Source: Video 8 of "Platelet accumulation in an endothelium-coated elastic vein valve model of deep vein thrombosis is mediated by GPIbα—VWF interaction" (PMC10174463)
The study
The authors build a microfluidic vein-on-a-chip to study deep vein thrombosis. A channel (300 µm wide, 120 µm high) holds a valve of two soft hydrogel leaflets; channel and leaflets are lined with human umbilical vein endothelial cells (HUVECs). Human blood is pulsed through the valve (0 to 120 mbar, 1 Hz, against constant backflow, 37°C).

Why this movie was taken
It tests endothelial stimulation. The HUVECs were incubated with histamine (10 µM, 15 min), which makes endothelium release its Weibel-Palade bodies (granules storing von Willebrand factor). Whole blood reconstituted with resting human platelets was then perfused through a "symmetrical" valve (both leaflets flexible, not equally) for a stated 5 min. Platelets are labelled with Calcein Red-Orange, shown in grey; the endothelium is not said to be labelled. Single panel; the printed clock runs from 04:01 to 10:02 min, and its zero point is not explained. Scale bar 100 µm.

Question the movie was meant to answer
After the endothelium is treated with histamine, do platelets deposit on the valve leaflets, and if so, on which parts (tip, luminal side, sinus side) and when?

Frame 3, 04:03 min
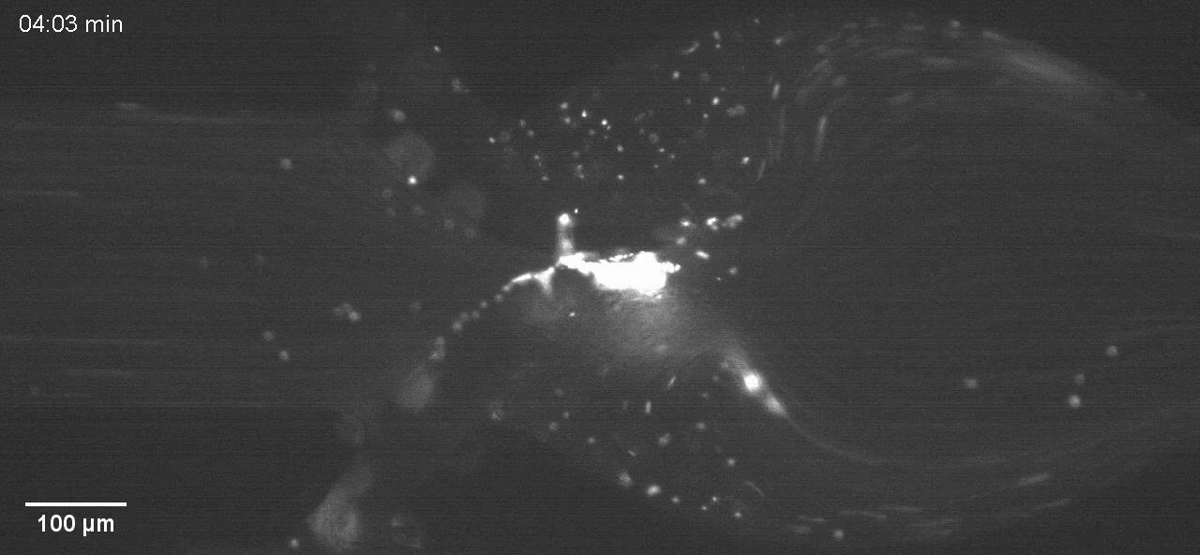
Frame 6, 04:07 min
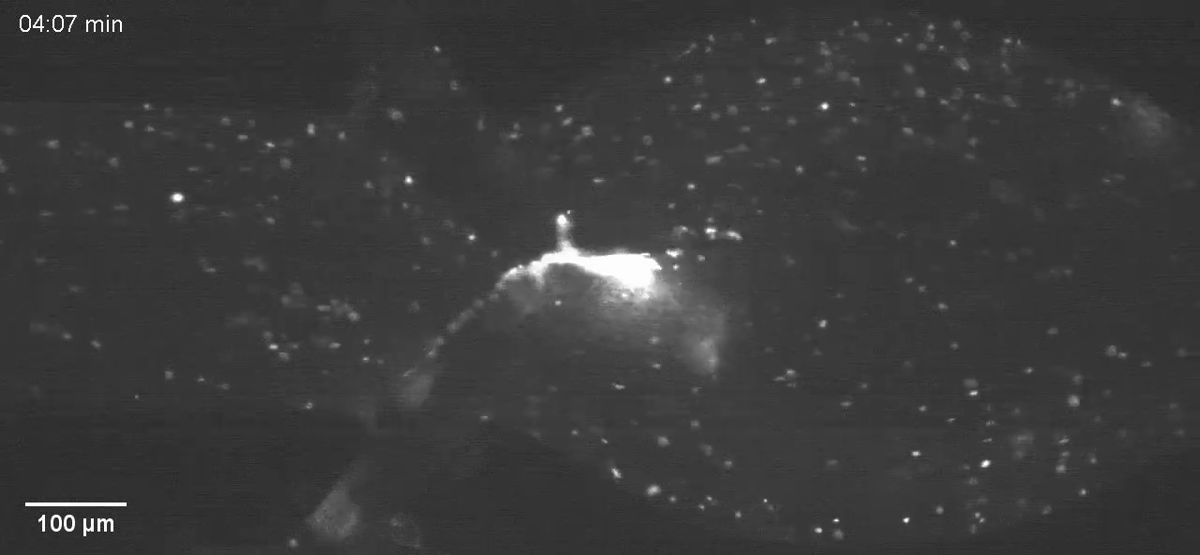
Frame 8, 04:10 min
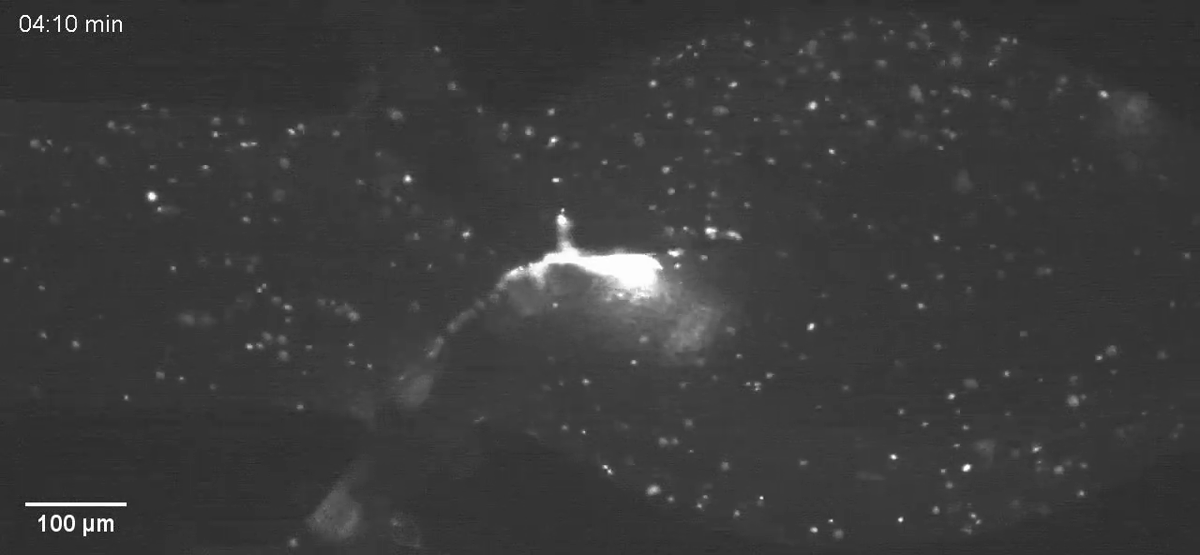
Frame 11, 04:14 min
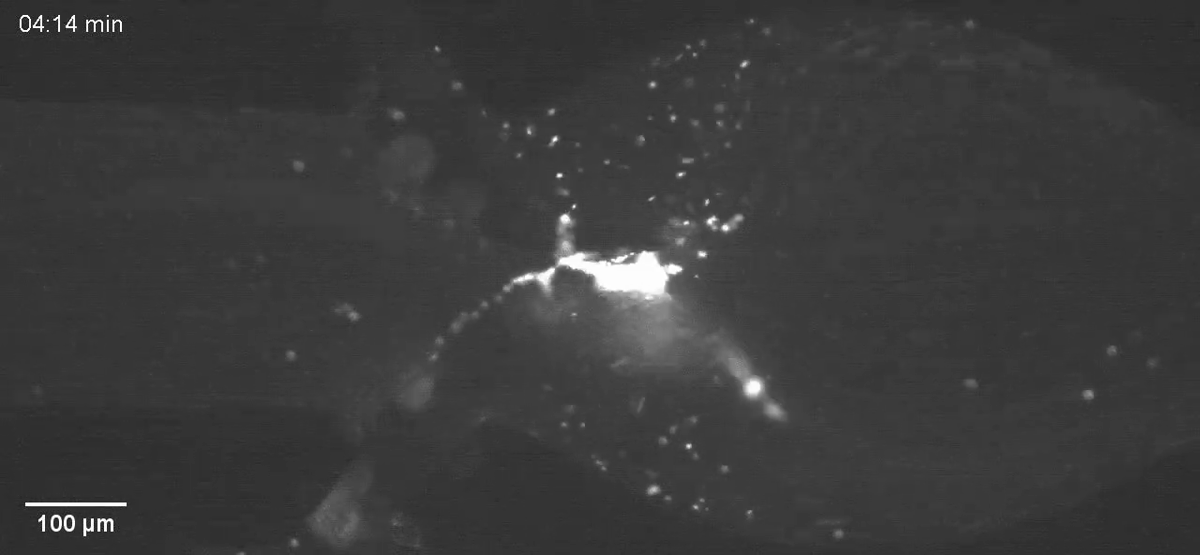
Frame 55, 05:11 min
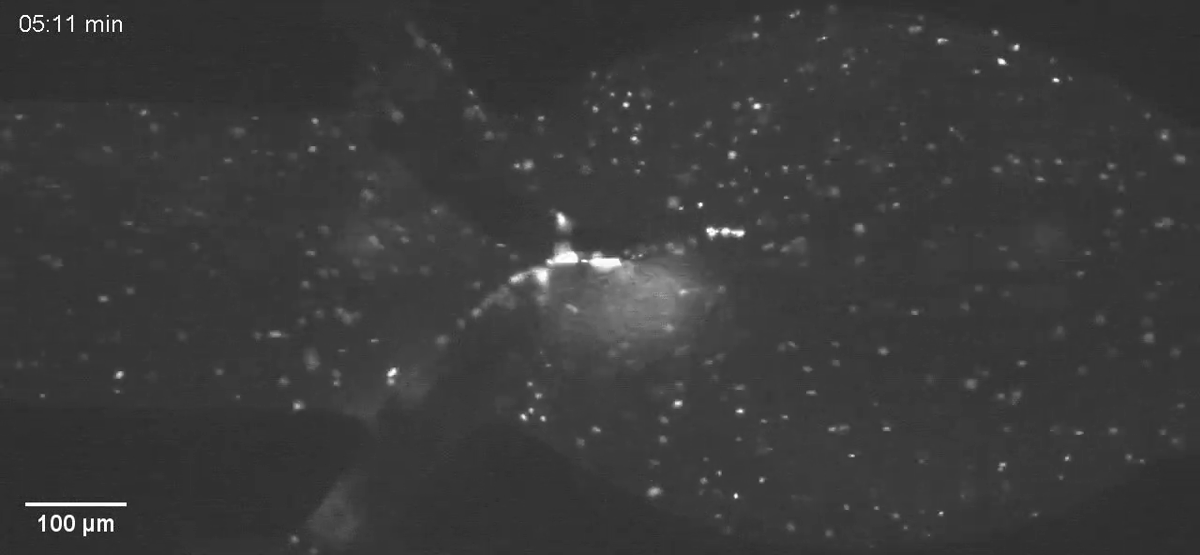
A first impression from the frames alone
Tip thrombus disappears, leaving a thin layer of separate platelets, and a dense thrombus later reappears on the same spot. Between frames 16 and 24 the saturated aggregate is replaced by a chain of small puncta and the beaded tail vanishes, but the bead row, spur and projection look about as sharp as before. A large refocus should have blurred these too, so real embolisation with a surviving basal layer gains weight over the notes' neutral reading. By frame 79 a dense mass occupies the same place. This may be a cycle of growth, detachment and regrowth from residual platelets. Both steps fall at recording joins.

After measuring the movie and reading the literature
Valve-tip platelet clump shrinks, then is replaced
In one chip with a histamine-treated lining, most of a bright platelet clump at a valve tip is gone after a gap in the recording while a row of platelets and an out-of-focus mass remain, and after the next gap a new clump sits there; the same laboratory had already reported tip clots that detach and form again in an earlier valve chip.

First, what cannot be tested: neither change was filmed. The clump on one leaflet tip is large in frames 1-16, small in 17-77 and large again from 78, and both changes fall between recordings. Free platelets can be followed from frame to frame inside each burst but not across these joins. Frames are about 0.1 s apart, so the printed clock is stretched over short bursts with unfilmed gaps. No embolus was seen, and no raw data or focal record exists. This is one loss and one return in one chip.

Is the loss real? Focus moved: an off-plane object fades steadily. But light summed over a wide box fell 29-35% at matched beat phase and later rose 49-66%. Moving platelets, which act as a brightness standard, changed by only 1-2% at the first join and 6-14% at the second. Blurring the clipped early clump by any radius from 5 to 100 px predicts more light near the tip than is there. A one-way focus drift does not give a fall and then a rise. Net loss is therefore well supported; net return somewhat less.

Against this, the opposite-tip cluster also dims and brightens, a floor cluster brightens 50% at the second join, and growth inside the bursts is slight or absent.

The first reader overstated one point: the thrombus did not shrink to a thin layer alone. An out-of-focus sinus-side mass persists. The sharp row left at the tip suggests, but does not prove, failure within the clump. That this row seeded the new clump is a guess; arrest of a passing clump or movement of the persisting mass would look the same.

Among five other movies, S2 shows a tip bulb lost at a join (-28%), a fragment in the sinus and an attached layer left behind, but no regrowth. S4 stays anchored, S6 and S7 have no tip thrombus, and S1 is not usable.

The paper partly shows this. Figure 5A, apparently the same chip, is massive at 3 min and reduced at 5 min; Figure 5C dips and recovers. Neither is discussed, and Figure S1H gives only totals. An earlier valve-chip paper already states that tip clots on stiff bare valves detach and form again under pulsed flow. What remains is an ordinary extension to flexible, endothelium-lined, histamine-treated leaflets, with a residual row, n = 1.

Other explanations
1) Refocus only, no loss (7%). For: focus markers change at both joins; dome brightens at the first. Against: wide-box flux falls although the early state is clipped; all blur radii overpredict; sharp platelets lie on the same spot.
2) Gain, exposure or display change (2% for the loss; a 6-14% share of the return is possible). Against: moving-platelet flux is steady. For: floor cluster +50% at the second join.
3) Segments spliced out of order (3%). Against: off-plane object fades steadily; Figure 5A shows large at 3 min, reduced at 5 min.
4) Gradual erosion instead of one embolic event (about 25% of real-loss cases). Not excluded; the gap is unfilmed.
5) Return by arrest of a circulating clump, or by the persisting sinus-side mass spreading or moving to the tip, instead of growth from the residual row. Open, and at least as likely as seeding: in-burst growth is small or absent.

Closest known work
PMC7497694 (opened): an earlier hydrogel valve chip cited as the group's own. Platelet clots on the tips of stiff symmetrical valves in pulsed whole blood 'detach... after reaching a critical size and forms again if pulsed flow is kept'; Fig. 6 caption gives detachment at 93 s. Same: hydrogel leaflets, pulsed blood, tip clot lost and re-formed. Different: no endothelium or histamine; stiff valves (flexible ones had no accumulation); no residual layer mentioned. What is left as new: a residual platelet row and a persisting sinus-side mass, on flexible endothelium-lined histamine-treated leaflets, in one chip.
PMC10174463 (source, opened): as above.
PMC8652131 (search abstract only): platelet recruitment to VWF strings transiently anchored on activated endothelium; no valve.
PMC4682839 (search abstract only): shear on growing platelet aggregates; no valve.

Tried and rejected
Printed clock as real time: rejected. 'Bead y' as a leaflet-motion signal: unusable. Median-step join detection in other movies mostly returned the pulse period. Bright-area steps in S1 as detachments: rejected, light is switched; S6 steps: no tip thrombus is visible there. Static objects as gain controls: inconsistent at the second join, so replaced by moving platelets. In-burst growth as proof of regrowth: slight, then flat. No embolus matching the loss was seen.

